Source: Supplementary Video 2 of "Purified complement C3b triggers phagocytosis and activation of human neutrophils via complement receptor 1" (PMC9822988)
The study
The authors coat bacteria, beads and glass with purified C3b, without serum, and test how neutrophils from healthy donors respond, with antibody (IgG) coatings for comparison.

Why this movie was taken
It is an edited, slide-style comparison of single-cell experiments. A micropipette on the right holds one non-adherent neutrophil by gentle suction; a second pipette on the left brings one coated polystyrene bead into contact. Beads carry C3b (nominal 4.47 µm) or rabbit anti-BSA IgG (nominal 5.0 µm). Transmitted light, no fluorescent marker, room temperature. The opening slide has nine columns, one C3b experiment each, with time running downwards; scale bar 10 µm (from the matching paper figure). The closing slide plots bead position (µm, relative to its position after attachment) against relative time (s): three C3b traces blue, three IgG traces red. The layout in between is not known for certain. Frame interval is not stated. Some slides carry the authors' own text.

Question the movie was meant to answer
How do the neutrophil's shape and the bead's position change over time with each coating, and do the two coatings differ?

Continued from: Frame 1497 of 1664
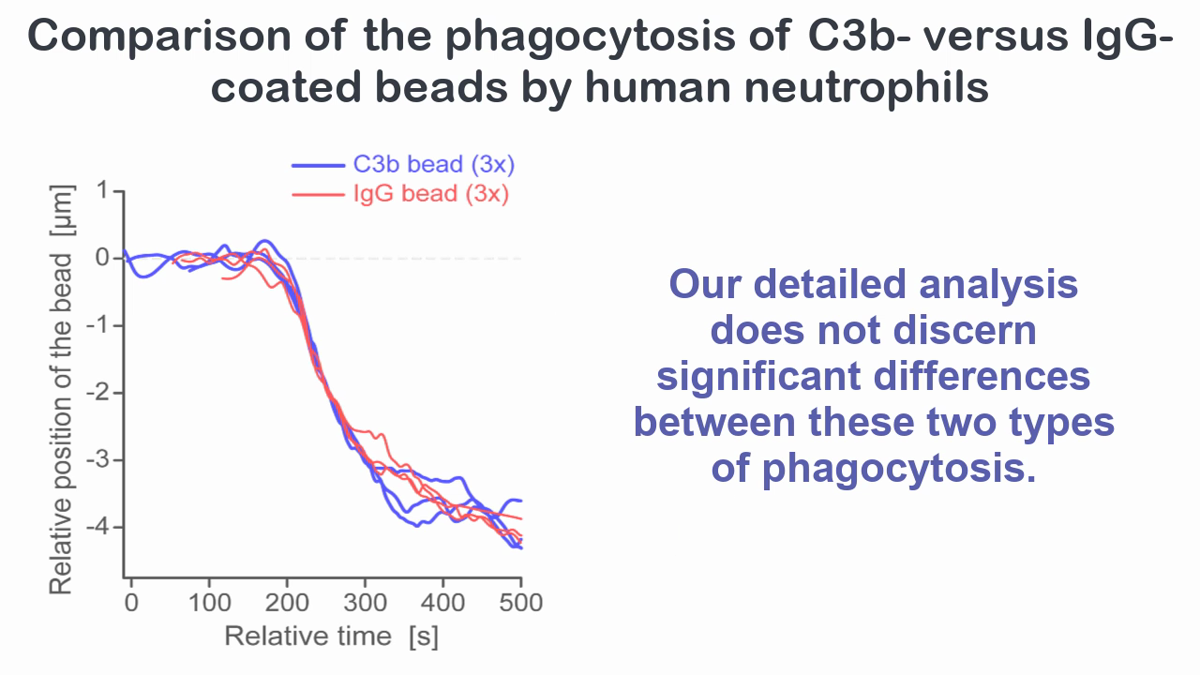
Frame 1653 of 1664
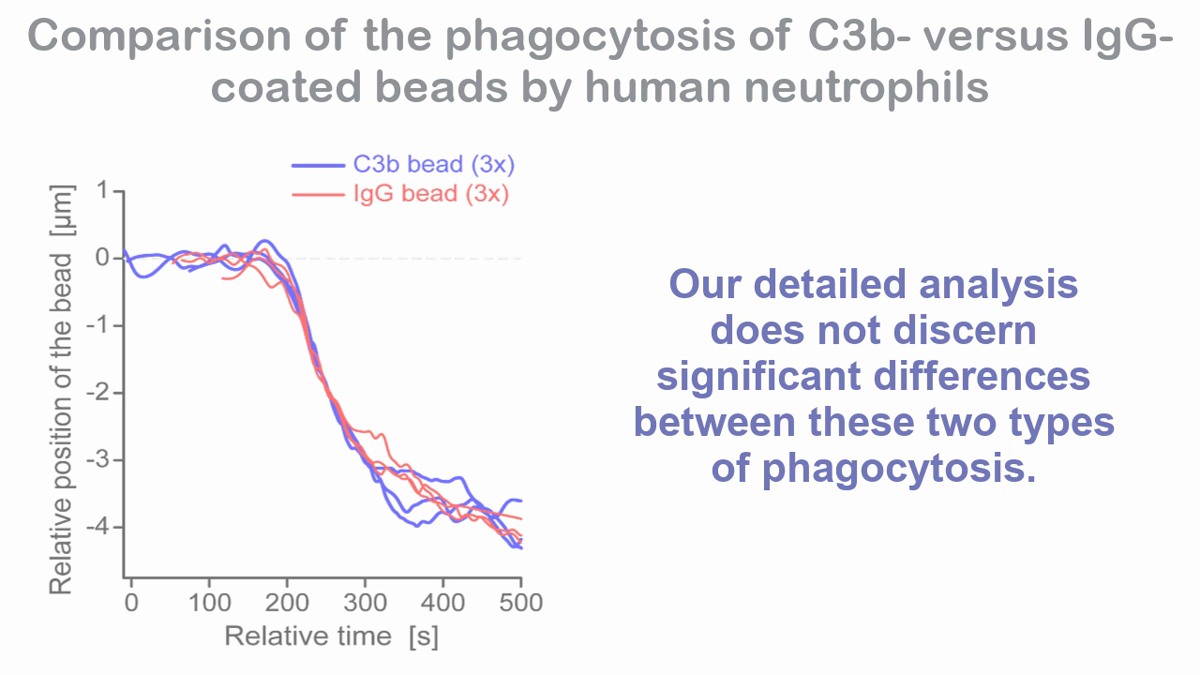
The neutrophils add no new behaviour: the six traces are identical, and the closing graph reaches full contrast and then starts to fade as the movie ends.

One absence still helps interpret the mechanism. With neither coating does a cell push its bead far outward before pulling; the largest excursion, about 0.25 µm in one C3b trace just before the turn, is no bigger than an earlier fluctuation. In other work, neutrophils meeting zymosan first push the particle outward by about 1 µm with a thick pseudopod, against about 0.1 µm for antibody-coated targets embraced by a thin lamella (PMC3029235). Here C3b and IgG therefore both seem to trigger the second mode, probably with actin spreading membrane thinly along the bead while tension or contractility draws it in. That supports shared mechanics more than end depth alone, but the receptors, the lag after binding and phagosome sealing remain untested here.

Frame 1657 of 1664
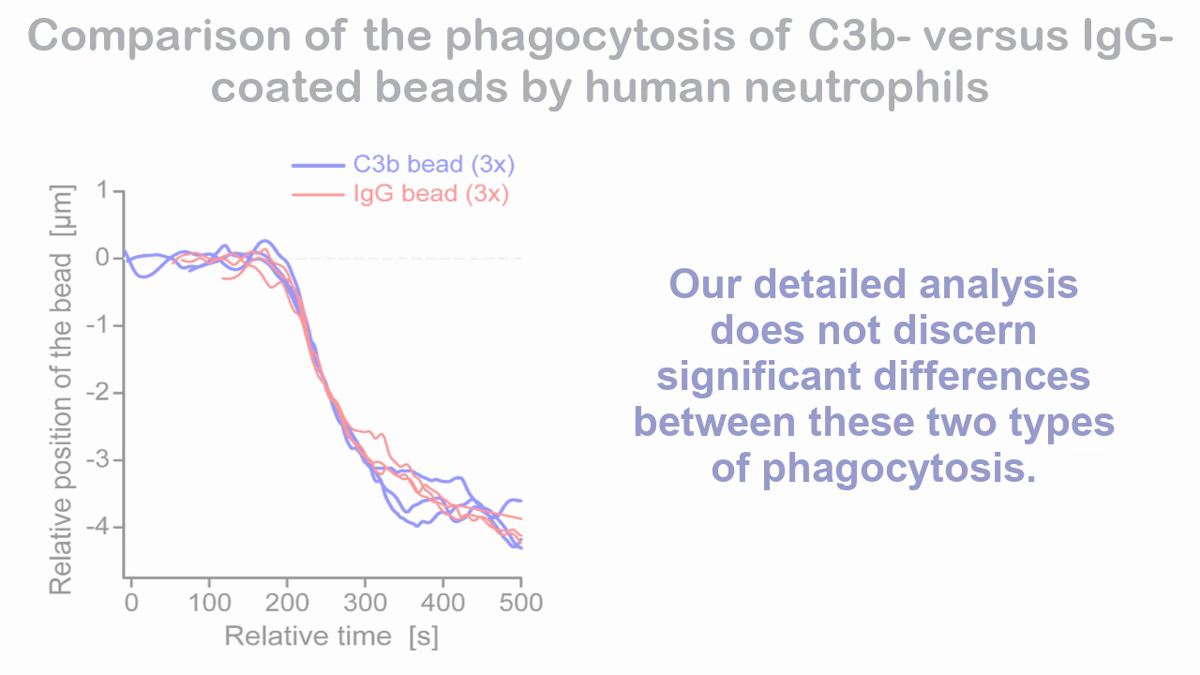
The neutrophils show nothing new: the six traces are unchanged, and only the closing slide is fading as the movie ends.

The matching slopes have a limit as evidence. In other work, zymosan and antibody-coated targets were drawn in at the same speed even though the outward push differed and cortical tension was about twofold higher with zymosan, probably because cytoplasmic viscosity rises with tension (PMC3029235). A shared inward speed can therefore hide different recognition and different forces. For C3b and IgG, the stronger evidence is the combination of equal slope, no clear outward push and thin cups on most cells, which suggests a similar balance of actin-driven spreading and inward tension, probably through complement and Fcγ receptors. It does not show that receptor identity is generally unimportant. With three cells per coating, a small difference could still go undetected, and blocking receptors or labelling actin would be needed to test where the two pathways converge.

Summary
Resting human neutrophils bind C3b or IgG beads without serum, spread membrane over them and draw them inward. Complement receptor 1 and Fcγ receptors probably recognise the coatings, while local actin assembly spreads the cup and cortical tension or contractility pulls; none of these is labelled. The nine opening filmstrips show C3b adhesion, local ruffling and deep uptake without a time scale. In the six tracked cells, beads stay near zero until about 170-200 relative seconds. On most cells, thin membrane then advances, slightly ahead of the bead's inward travel where it is clearest. The beads move in at about 0.03 µm/s, easing to roughly 0.02 µm/s after 250 s. After about 310-360 s, the pull slows further or pauses as ruffles subside and the cells round up. By 500 s, C3b beads have moved 3.6-4.3 µm inward and IgG beads 3.9-4.2 µm. All remain near the cell front, and phagosome sealing is not visible.

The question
The movie answers partly. How shape and bead position change is clear: with both coatings, a round cell spreads membrane around the bead, draws it in and becomes compact again (C3b, frames 333-753; IgG, frames 921-1397). The traces overlap during the main pull and reach similar depths (frames 1397 and 1489), with no large outward push. I see no consistent coating difference, matching the authors' closing text. However, three tracked cells per coating cannot establish equivalence, the IgG beads are nominally larger, and relative time, probably aligned on the pull, prevents a comparison of lags after binding. Equal inward speed alone is weak evidence, since zymosan is also drawn in at that speed in other work (PMC3029235). Receptors, forces and sealing are not tested.

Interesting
1. The plotted pre-pull records last only about 80-200 s, but they need not start at attachment. The paper's first movie shows the top C3b cell with a clock, and it pulls about seven minutes after its bead touches. A slow, perhaps variable trigger may release a stereotyped mechanical programme. Confidence is high for that one lag, moderate for the shared slope and low for variability, since five lags are unknown. Test with true contact times, calcium imaging and varied ligand density.

2. The bottom C3b cell stalls for about 115 s between −3.1 and −3.3 µm, and one IgG cell, probably the middle one, for about 40 s near −2.6 µm. The middle C3b bead instead reaches −4.0 µm and moves back by about 0.4 µm as its squeezed body rounds up. Local resistance, incomplete cup closure or cell re-rounding could cause these late differences. The timings are clear, the causes unknown. Test with labelled actin, a sealing assay and myosin or actin inhibitors, comparing many cells.

3. Cup shape varies within the IgG group: the middle cell builds a one-sided, ruffled cup as its bead shifts sideways, from about 150 s and so before the pull, while the bottom cell shows little ruffling. Their main pulls are still similar, although the middle cell is probably the one that pauses later. Pulling may tolerate uneven protrusion. Confidence is moderate because out-of-plane membrane could be missed. Test with three-dimensional membrane and actin imaging.

